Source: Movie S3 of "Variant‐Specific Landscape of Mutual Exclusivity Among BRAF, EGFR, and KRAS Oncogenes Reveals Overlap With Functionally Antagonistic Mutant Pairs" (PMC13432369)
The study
The authors analyse which BRAF, KRAS and EGFR mutations occur together in tumours, then use doxycycline-inducible lentiviral constructs to express a second oncogene in cancer cell lines that already carry another one.

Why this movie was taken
It is listed as the non-induced control for a doxycycline-treated movie. LS513 human intestinal adenocarcinoma cells, which carry KRAS G12D, were stably transduced with inducible EGFR A289V linked to GFP through P2A and used as a polyclonal puromycin-selected pool. The caption says no doxycycline was added; the frames carry no treatment label, so this assignment rests on the caption alone. Single panel: phase contrast in grey, GFP in green (reports expression of the transgene). IncuCyte S3 imaging, one image every 12 h, printed clock from 0 to 6 days. Field 0.83 x 0.82 mm; scale bar 400 µm.

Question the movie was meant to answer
How do cell number, cell shape and arrangement, and green signal behave over six days in this condition?

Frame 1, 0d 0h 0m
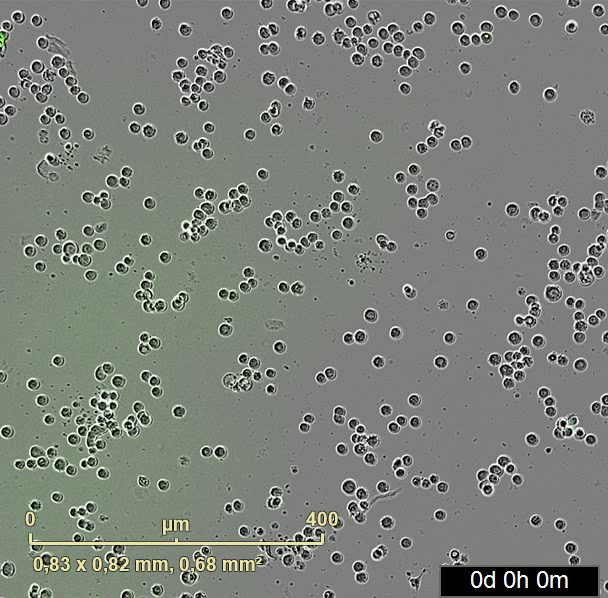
LS513 cells are colorectal carcinoma cells whose KRAS G12D stays largely GTP-bound and drives the RAF-MEK-ERK pathway without needing much receptor input. The pool also carries an inducible EGFR A289V, an extracellular-domain mutant known from other work to favour the receptor's active conformation. Its transcript also encodes GFP, and ribosome skipping at P2A releases the two proteins separately, so GFP reports transgene expression but not receptor activity. Without doxycycline the promoter should be nearly silent, apart from leak that may differ between cells with different lentiviral integrations. This control therefore asks how the KRAS-mutant cells attach, cluster and multiply with the second oncogene off.

At time zero the population looks freshly seeded. Nearly all cells are refractile spheres about 15-20 µm across, single or in loose groups, with bare substrate between them. Their cortex is still rounded, and they have not yet built broad adhesions or a cohesive epithelial sheet. A few elongated or flattened cells have some spread, while granular remnants probably come from cells killed during detachment and plating. GFP is essentially absent except for a bright patch at one edge of the field, possibly a leaky cell or autofluorescent debris; the diffuse haze follows no cell outlines and is background, not expression.

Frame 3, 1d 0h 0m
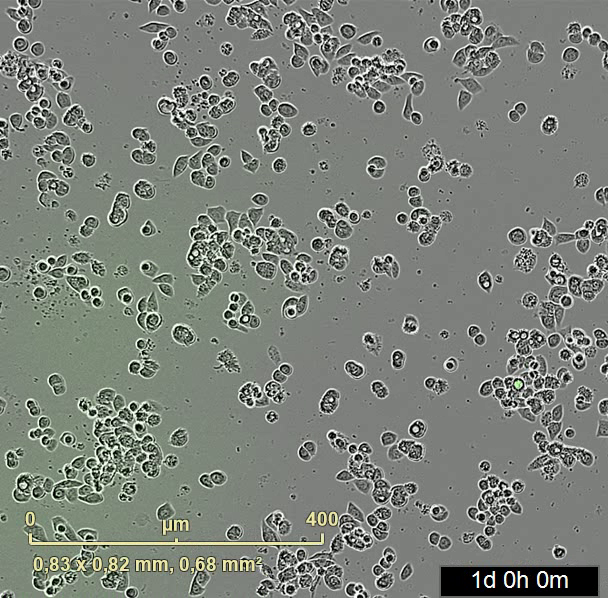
The LS513 cells are attaching and rebuilding epithelial contacts. By 12 h some have flattened or become tapered, and by one day many loose groups are tighter islands with polygonal or spindle-shaped cells at their margins. Integrin adhesions and actin-driven spreading probably flatten the edge cells, while cadherin contacts hold the islands together. Many cells are still round, so spreading is uneven.

Paired cells and fuller islands suggest that division has begun, although cells meeting could also contribute, and 12 h sampling captures no division directly. Ragged, granular cells among healthy neighbours point to some blebbing or death, perhaps from plating stress. Bright round inclusions in several cells may be vacuoles, mucin-filled lumina or engulfed cells.

GFP remains almost absent: faint spots at 12 h and one bright round body within an island at one day, either a rare leaky cell or an autofluorescent dying one. The initial edge patch has gone by 12 h, making debris or a loosely attached cell likelier than a stable leaky expresser.

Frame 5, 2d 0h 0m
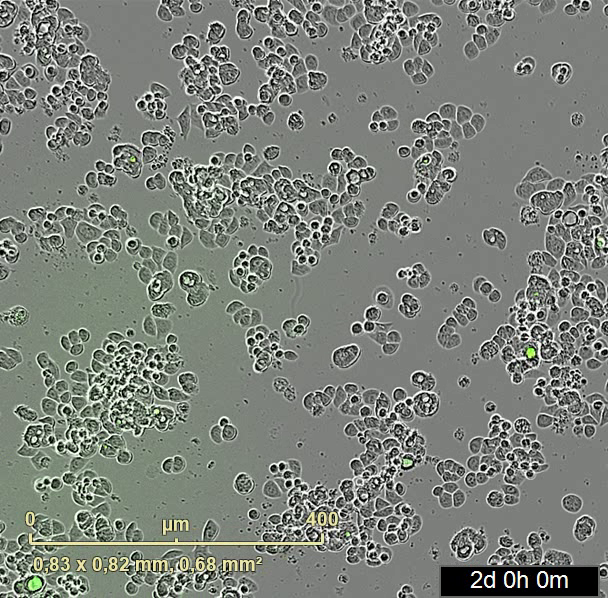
The LS513 cells have moved from attachment into colony growth with almost no GFP-reported transgene expression, as expected if KRAS G12D sustains proliferation by itself. An approximate count of cell-like bodies has about doubled since plating, while open substrate keeps shrinking; islands are larger, several have merged, and isolated pairs have given way to compact groups of four or more. That makes division a likelier main source than aggregation alone. Many cells now sit as closely apposed polygons and tapered margin cells are fewer, so cell-cell adhesion seems to be winning over spreading. Crowded, refractile island centres suggest piling up, mixed with granular, probably dying cells.

Rounded inclusions have become more prominent, which fits mucin-filled or lumen-like spaces, though engulfed cells remain possible.

GFP-channel signal has risen from one body to a few bright ones and several specks. The brightest, present near the field's edge since 1.5 days, fills a rounded, phase-bright inclusion while the cell around it stays dark. Freely diffusing GFP made by that cell should light its whole cytoplasm, so vacuole or lumen contents, or an engulfed cell, fit better than simple leak in the host. Most cells remain dark.

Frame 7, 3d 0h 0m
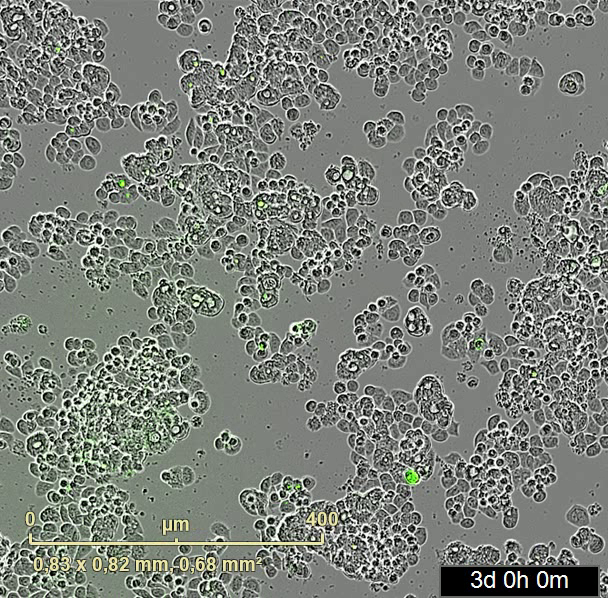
The LS513 cells are still in active colony growth, filling and thickening their islands more than scattering. Islands have enlarged and joined into broad colonies, with open substrate between them. Polygonal cells line many margins, while the centres are crowded and refractile, as expected if daughters stay adherent and pile up. That suggests weak contact inhibition, plausibly supported by KRAS G12D, though no division is resolved. Granular fragments have also accumulated, so death continues alongside net growth.

Several inclusion-bearing bodies have become larger, smooth-edged and elongated, with multiple bright cavities. This favours compact multicellular structures with lumen- or mucin-like spaces over single engulfed cells, without proving secretion.

GFP-channel signal appears in more small specks, and faint speckling begins over the densest colony, but nearly all cells remain dark. One bright body beside a colony changes from a partial patch to a filled sphere, then becomes speckled, fitting a dying or leaky cell. The edge body with a filled inclusion is at the border by 2.5 days and out of view by three, so its contents stay unresolved.

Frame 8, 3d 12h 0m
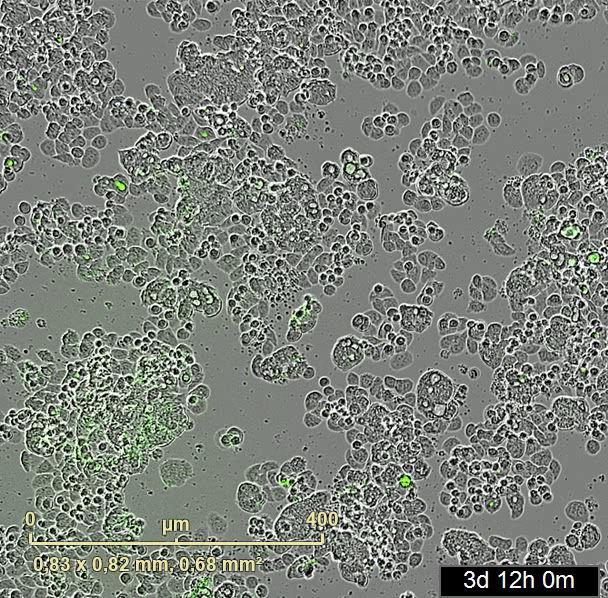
The LS513 colonies are now reorganising as well as growing. Several groups of separate, beaded cells have become smooth-edged domains whose internal cell borders are hard to see. Strengthening cadherin junctions that pull neighbours together could do this, and so could flattening, because the interior of the largest, uppermost domain, about 120 by 75 µm, is more uniform and less refractile than the beaded cells around it. A small isolated body has clearly flattened: its elongated, knobbly outline spreads into a nearly round, low-contrast disc about 45 µm across, with roughly a third more area. Crowding and overlap may hide borders elsewhere. Area gain is modest and substrate remains open, so coverage understates growth if cells are also stacking.

One two-lobed body has rounded into a larger structure with fewer, wider cavities, fitting lumen expansion or coalescence driven by fluid or mucin. A neighbouring body loses most of its distinct cavities, so these spaces are not permanent.

GFP-channel signal brightens in a few bodies and cavities, while the speckled body beside the colony becomes smaller and more compact, favouring a dying cell. Speckling also strengthens over the densest colony, where autofluorescent debris or uneven background is likelier than widespread leak; most cells stay dark.

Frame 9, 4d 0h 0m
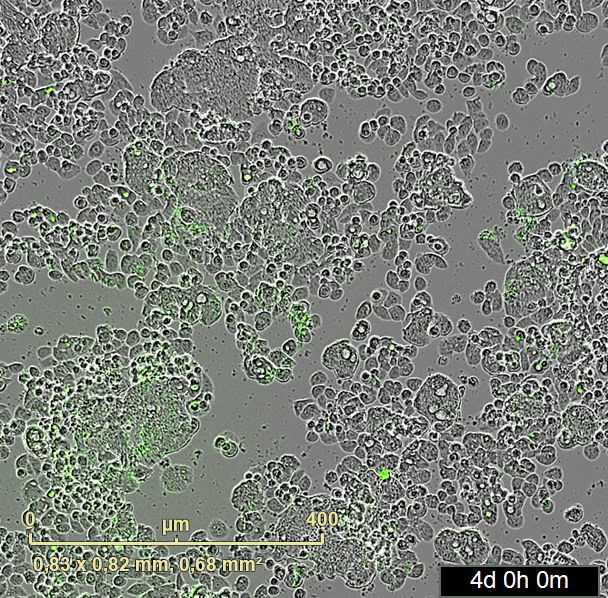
The LS513 colonies keep consolidating into cohesive, smooth-edged domains while cells continue to accumulate around them. In the upper colony the smooth domain has broadened to about 150 by 90 µm, and similar domains have enlarged or formed in the central, lower-left and right-hand colonies. Their fine, even texture without visible cell borders fits tightly joined, flattened cells, although stacking cannot be excluded without depth. Loose round cells still surround them, so the change is local, as expected if junctional adhesion strengthens where crowding is greatest. The isolated disc did not grow noticeably, so spreading does not guarantee continued expansion. Open substrate shrinks by about a third, so lateral expansion continues, with any growth upward in addition.

The large cavity-bearing body has enlarged slightly, and its several rounded cavities have become fewer and irregular; a nearby body has gained clear ones. This supports remodelling lumen- or mucin-like spaces, with coalescence likely but not resolved.

Weak GFP-channel speckling now covers roughly half as much area again, mainly over dense colonies and granular clumps, although few bodies are bright. Several bright bodies fade or shrink while new specks appear, and an elongated granular clump becomes more speckled. This turnover favours dying, autofluorescent material over stable leak, without excluding rare leaky cells.

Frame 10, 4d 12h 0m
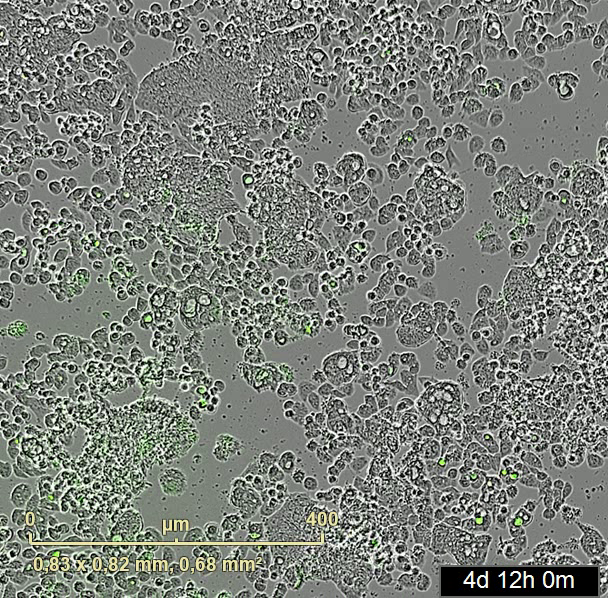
The LS513 colonies are now thickening and remodelling rather than only smoothing. The right-hand colony has become a dense, refractile mass in which most earlier compact bodies can no longer be picked out, fitting cells piling up, with death or shedding mixed in. The upper smooth domain still extends its edge, but the lower-left one has turned granular and a gap has opened within it. The isolated disc has shrunk and roughened, so neither cohesion nor spreading is uniform or permanent. Elsewhere cells keep filling gaps, and open substrate falls by about another third. Near the lower edge, a rounded cavity-bearing body has flattened into an angular sheet, probably as substrate adhesion overcame cortical tension.

The large body that had a few irregular cavities now shows many, so my coalescence reading was too one-directional; cavities may form, divide or shift through focus.

The weak GFP-channel speckling has dropped to less than half its earlier area, so it does not build up as steady expression would. Several new bright bodies lie inside rounded inclusions while their hosts stay dark, and the brightest earlier one has gone. GFP made by the host should fill its cytoplasm, so such confinement favours autofluorescent contents or engulfed cells over leak in the host. Most cells remain dark.

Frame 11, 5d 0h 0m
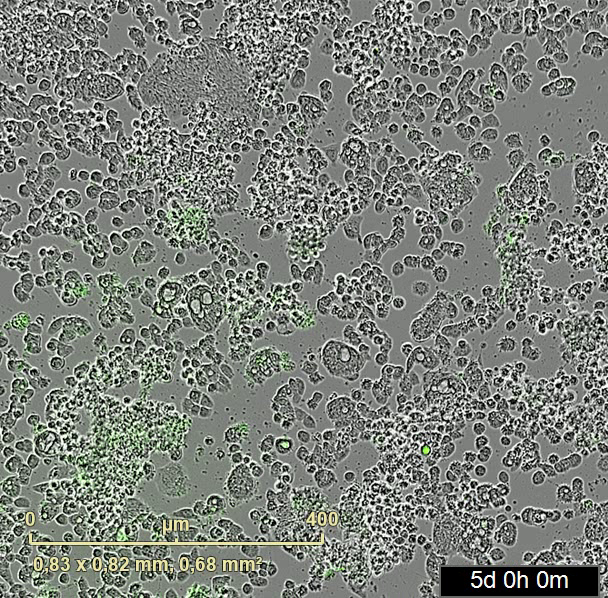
The LS513 colonies are now loosening and rounding up locally, the first sign of a shift from growth toward loss of adhesion and probably death. The central masses, which had smooth areas and hidden cell borders, have become refractile and beaded, and the dense right-hand colony has opened into clumps with bare substrate between them. Across the field, open substrate is nonetheless slightly lower than before, because loosened cells fill gaps elsewhere. Many flattened, polygonal cells at lower right have been replaced by round ones, and isolated cells there have spiky or blebbed outlines. Nutrient depletion, acidification or crowding probably weakens integrin and cadherin adhesion; detached cells drifting between 12 h images could contribute. KRAS G12D therefore does not keep the culture cohesive at high density.

The upper smooth domain keeps its edge but loses ground on its right side to granular cells. Several cavity-bearing bodies persist, so the breakup has not yet reached every structure.

Most inclusion-confined GFP-channel bodies have gone and one bright body stands out. Diffuse speckling follows the granular clumps, favouring autofluorescent dying material over leak.

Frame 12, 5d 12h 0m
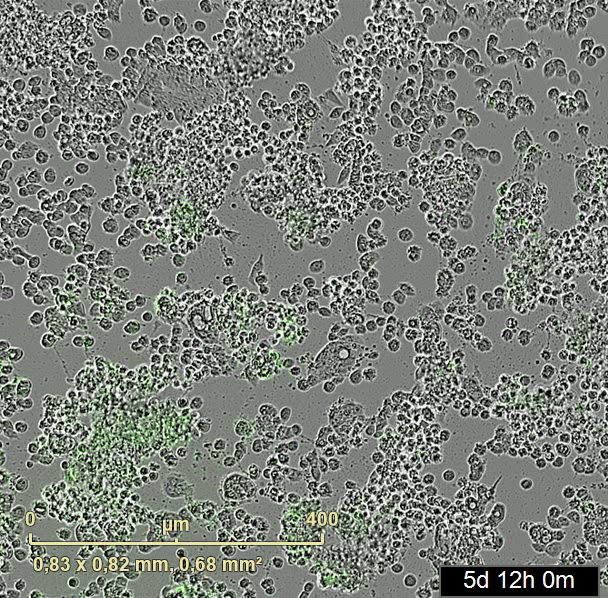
The LS513 culture continues to come apart, and the cavity-bearing structures are now failing too. The large round body near the centre has flattened into an angular, ragged-edged patch with one round cavity, one of the paired bodies in the left-central clump has lost its clear cavity, and several bodies to the right of the central patch can no longer be picked out among beaded cells. Junctions that sealed these spaces have probably weakened, although collapse, rupture or burial under loose cells would look similar.

The upper smooth domain shrinks further as granular cells encroach, and the cells beside it are heaped out of focus. Round cells gather into knobbly clumps, and open substrate increases for the first time, to over one and a half times its earlier extent. A few spindle-shaped cells and thin strands, perhaps retraction fibres, still mark attachment. Net growth has probably stalled, with death or detachment offsetting division, although clumping alone would also uncover substrate.

The single bright GFP-channel body has gone, arguing against a stable adherent expresser. Diffuse speckling changes little in extent and stays on the granular clumps, still favouring autofluorescence over leak.

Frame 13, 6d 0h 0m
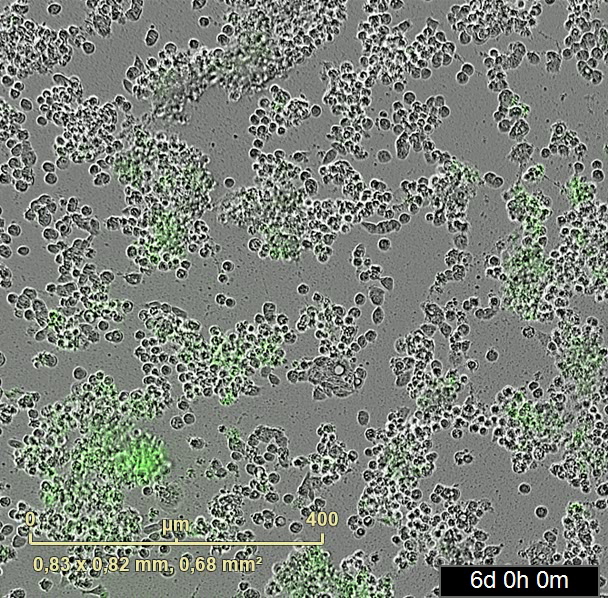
The LS513 culture is breaking into rounded, loosely held clumps as cell-substrate adhesion keeps weakening. The upper smooth domain has gone. A heaped, out-of-focus band of granular cells now borders a wide gap between it and the colony below, so cells there have probably peeled or retracted into a raised mass rather than all being lost. Elsewhere bare lanes widen further, and most spindle-shaped cells and thin strands are lost. Detachment, death and inward retraction could all contribute, so coverage cannot separate cell loss from clumping.

The elongated cavities in the left-central clump have disappeared, and a rounded body near the lower edge has lost its smooth rim. The central patch, however, has drawn in while keeping its round cavity, so failure of these structures is not universal.

GFP-channel signal has strengthened over clumps throughout the field, covering more than twice its earlier area, and most strongly in a blurred, multicellular patch about 70-80 µm wide on the lower-left colony, where speckling was already present. Its blur suggests a raised mass above focus. Thicker heaps of autofluorescent dying cells still seem likeliest, but leaky expression cannot be excluded. Without induction, six days therefore bring colony growth, smoothing and then breakup, without uniform reporter activation.

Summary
LS513 cells carry KRAS G12D, which can drive RAF-MEK-ERK signalling with little receptor input. The EGFR A289V-P2A-GFP cassette should stay nearly silent without doxycycline. At 0 d, the cells were mostly round and single or loosely grouped. By 1-2 d many had flattened into polygons and built islands, and an approximate cell count doubled, so division probably outpaced loss. Through 3-4 d the colonies merged and some formed smooth-edged domains with hidden cell borders, probably by cadherin adhesion and flattening, with stacking possible, while rounded bodies developed lumen- or mucin-like cavities. From 4.5 d this order became unstable. At 5 d many colonies were refractile and beaded although open substrate was at its lowest; it then increased, and by 6 d rounded cells sat in loose or heaped clumps separated by bare lanes, with the upper smooth domain gone and few cavities left. Weakened adhesion, depleted medium and death are likely causes, none measured here. GFP-channel signal stayed sparse at first, speckled the dense colonies by 4 d, fell by more than half at 4.5 d, and rose again over clumps at 6 d.

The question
The movie answers this partly. Cell number roughly doubles by 2 d and probably rises to about 4 d; afterwards crowding, clumping and detachment prevent a reliable count, and a net loss by 6 d is possible but unproven. Open substrate shrinks until 5 d and then more than doubles by 6 d. Shape and arrangement are clear: round scattered cells (0 d), polygonal islands (2 d), smooth domains and cavity-bearing bodies (4 d), then rounded, fragmented clumps (5-6 d). GFP-channel signal is confined to a few bodies at 2 d, often inside inclusions, and is widespread but mostly weak and clump-associated at 6 d, with one brighter patch. The doxycycline-treated movie differs clearly: by 1 d some cells shine across their whole bodies, and they grow as bright patches. No such whole-cell filling is clear here, so the reporter contrast supports the caption. One unlabelled field cannot verify treatment or show what EGFR A289V does.

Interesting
1. The culture breaks up at 5-6 d although the caption says the second oncogene was not induced, so late rounding and detachment alone would not show oncogene toxicity. The treated field starts sparser and does not simply repeat this breakup: its GFP-positive groups become large, smooth, cavity-filled masses. I am confident of the breakup, not its cause; crowding may explain part of the difference. Matched seeding, medium renewal and annexin V or caspase dyes would test depletion, crowding and death.

2. Cavity-bearing bodies form, remodel and mostly disappear here without doxycycline, while one cavity persists at 6 d. In lung cancer lines, forced KRAS and EGFR co-expression causes vacuolization and macropinocytosis (PMC4478584), so LS513 cavities need a baseline before being read as that response. They look more abundant in treated GFP-positive masses, but I did not count them. Lumens, mucin stores, vacuoles and engulfed cells remain possible, and my confidence is moderate. Confocal stacks with ZO-1, ezrin and MUC2 staining, dextran uptake and hourly imaging would distinguish these.

3. Late GFP-channel signal follows granular clumps, and earlier spots often lay inside inclusions of dark cells. This suggests autofluorescent dying material, but the treated movie also has very bright inclusions within GFP-positive masses, so confinement alone does not rule out GFP; my confidence is low to moderate. Untransduced LS513 imaged in parallel, a viability dye with flow cytometry, and transgene RT-qPCR would separate them.

